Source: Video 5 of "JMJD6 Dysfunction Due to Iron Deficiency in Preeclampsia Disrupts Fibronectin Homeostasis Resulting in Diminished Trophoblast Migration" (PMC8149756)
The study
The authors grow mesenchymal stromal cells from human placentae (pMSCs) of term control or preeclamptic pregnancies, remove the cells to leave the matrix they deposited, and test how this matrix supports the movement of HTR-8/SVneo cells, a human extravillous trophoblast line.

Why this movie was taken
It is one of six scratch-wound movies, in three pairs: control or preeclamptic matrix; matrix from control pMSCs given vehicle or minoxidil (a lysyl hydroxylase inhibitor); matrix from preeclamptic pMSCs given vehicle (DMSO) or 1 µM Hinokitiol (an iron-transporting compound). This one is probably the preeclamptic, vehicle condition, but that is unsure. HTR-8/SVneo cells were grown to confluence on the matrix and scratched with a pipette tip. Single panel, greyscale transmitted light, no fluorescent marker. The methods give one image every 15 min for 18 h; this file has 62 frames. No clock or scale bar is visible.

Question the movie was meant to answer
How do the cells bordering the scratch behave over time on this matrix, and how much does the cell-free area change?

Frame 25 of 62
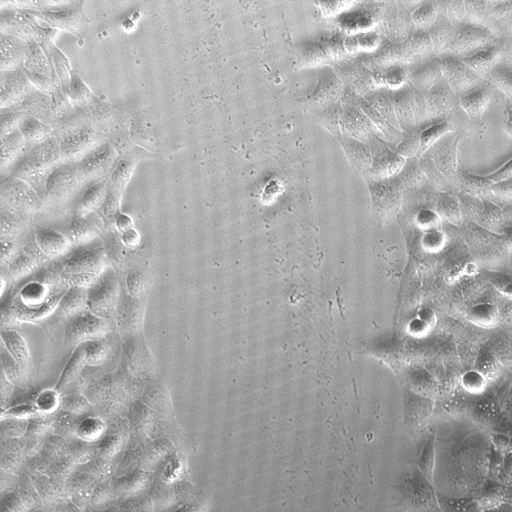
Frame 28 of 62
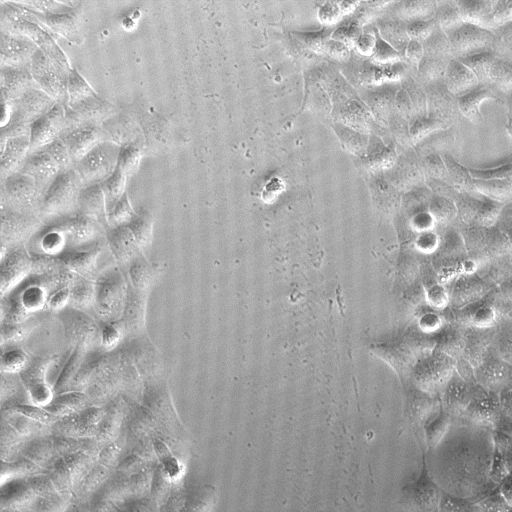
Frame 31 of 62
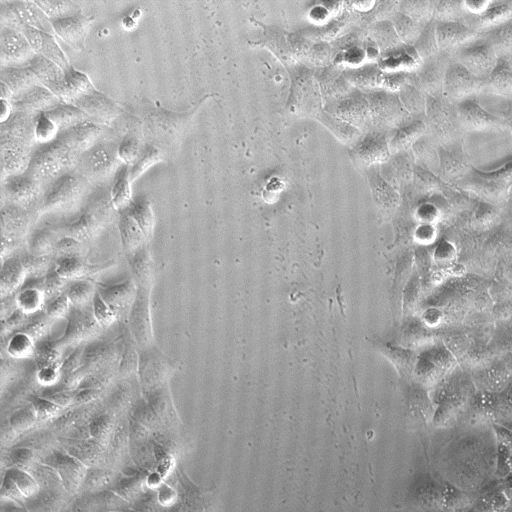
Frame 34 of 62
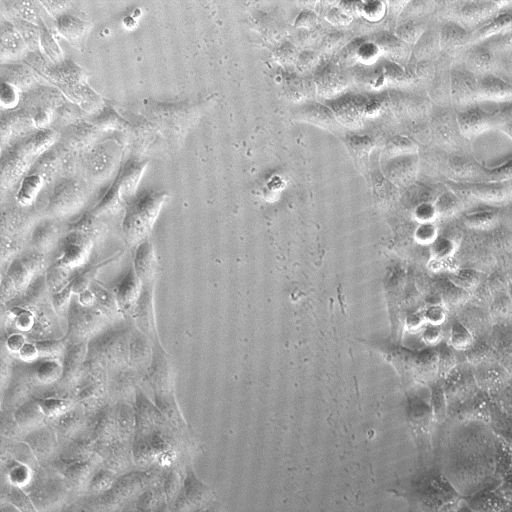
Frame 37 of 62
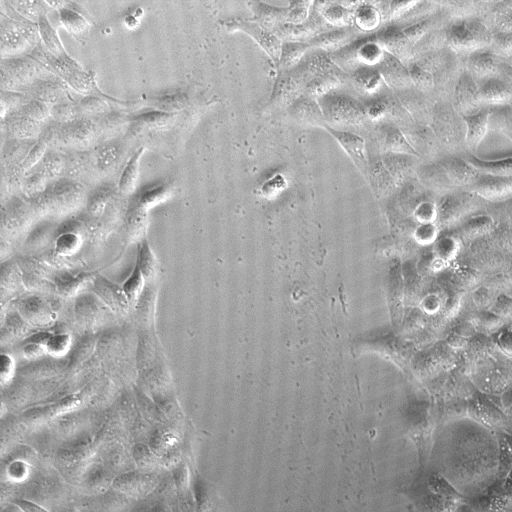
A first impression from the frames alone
Two probable sisters fail to respread for over 7 h, then bleb one after the other. A cell that took about 90 min to divide leaves two bodies that stay round and in contact while neighbouring daughters flatten within an hour. The lower one breaks into blebs by about frame 53 and its partner by about frame 58, a delay of roughly an hour. A shared fate at nearly the same age points to a defect inherited from the mother, such as mis-segregation or mitotic stress, rather than a random event. In other cells, prolonged mitosis can lead to arrest or death of the daughters. A shared bad position, on top of the sheet and away from matrix, is the main alternative.

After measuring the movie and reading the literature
Two neighbours, probably not sisters, round and die
Two touching round cells behind the wound edge break into blebs an hour apart after about nine hours spent round, but they are most likely two neighbours that rounded up 90 minutes apart and not daughters of one division.

Whether these cells are in mitosis, and how they die, cannot be tested here: there is no DNA marker, death marker or focus series, and there is one pair.

What is seen is simple. Two round cells behind the wound rim stay in contact for hours. The lower blebs at frame 53 and the upper at frame 57, an hour apart at the paper's frame interval. The first reader's contrast with neighbours needs narrowing: daughters were flat within three frames in about 6 of 10 divisions inspected.

The inherited-defect idea requires sisters, and these probably are not. The lower cell rounds at frames 16-17 and stays in place. From frames 18 to 22 a separate flat cell lies above it; at frame 22 it darkens and at frame 23 a polygonal, retracting body stands at that spot, bounded by the flat cell's edge. The first cell looked the same when it rounded. In 10 divisions the daughters' midpoint lies 0.5-10.3 px from the mother; in the pair it lies 15.3 px away, outside all ten.

Two things speak against this. The lower cell shrinks around frame 23 by about as much as a dividing cell does, and the division finder could not pick up very displaced daughters. I therefore put neighbours at 0.85, not higher.

On this reading the supposed 90-minute mitosis is the gap between two roundings, and the cells spent 9 and 8.5 hours round. Mitotic arrest followed by death is the simplest cause, about even odds; loss of anchorage is the main rival, since at least two other cells stay round for hours without blebbing. Single cells that stay round and then fragment appear once each in Videos 6 and 4, that is 2 of 5 other movies; no second pair was found. The behaviour is thus not shown to depend on this matrix, and rates were not measured.

Figure 7, Supplementary Figures 4 and 5 and the passages read report wound closure only. The nearest paper opened, PMC3006339, describes variable times to death in drug-arrested cells, and PMC3154265 a 12.5-hour mitotic block ending in death. What remains new is one unperturbed example in HTR-8/SVneo. Low interest.

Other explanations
1. Sisters with an inherited defect (first reader), about 0.12. For: size drop of the lower cell near f23 like a real division. Against: flat cell already at the upper site, which contracts there; offset 15.3 px against 0.5-10.3 px in 10 divisions. A decisive DNA label is not available.
2. Anchorage loss: damaged interphase cells round up on the sheet and die, about 0.4 as cause of rounding. For: cells near (320,430), apparently f18-62 with identity uncertain at f24-26, and near (50,360), about f33-62, stay round without blebbing; no plate seen. Against: abrupt rounding from a spread state. Not testable without z-stacks.
3. One cell's rounding or death triggers the other, about 0.1. For: contact and order. Against: n = 1; a cell touching another long-lived round cell divided (1 event, f22-23).
4. Preeclamptic matrix effect: not supported; single cells do the same in Videos 4 and 6 and no rates were measured.
5. Imaging artefact: excluded for the blebbing. Frame-to-frame change is steady (9.9-13.0), no sign of repeats or splices.

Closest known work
Nearest opened: PMC3006339 (passages). Same: phase-contrast time-lapse of rounded, mitotically arrested cells that die after variable times. Differs: drug or Cdc20 siRNA arrest, cancer lines, longer (HeLa mean 18 h after Cdc20 siRNA).
PMC3154265 (passages): U2OS p53DD cells blocked in mitosis 12.5 h on average and dying without exit, untreated mitosis about 1.5 h. Differs: virus-induced DNA damage; that death was mostly caspase-independent.
PMC6303304 (passages): time to death correlated between sister leukaemia cells under vincristine; a precedent only if these were sisters.
PMC4946878 (abstract only): prolonged or disturbed mitosis triggers p53-dependent death or senescence after exit, close to the first reader's idea.
Left as new: only an unperturbed HTR-8/SVneo example, one touching pair. Two HTR-8/SVneo searches returned no time-lapse of this.

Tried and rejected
Template matching picked up flat cells and did not transfer between movies. A ring detector found both bodies in Video 5 (f23-58, f27-55) and was run on all five others; an earlier version timed out. Several Video 6 long tracks were debris or tracking errors, so no rates are given. Radius and core area were tried as a test of division; they lean towards division but a single control does not decide. The automatic division finder was mostly false positives; 11 candidates were inspected and one was dropped (f3, the 'mother' is itself a daughter), leaving 10.

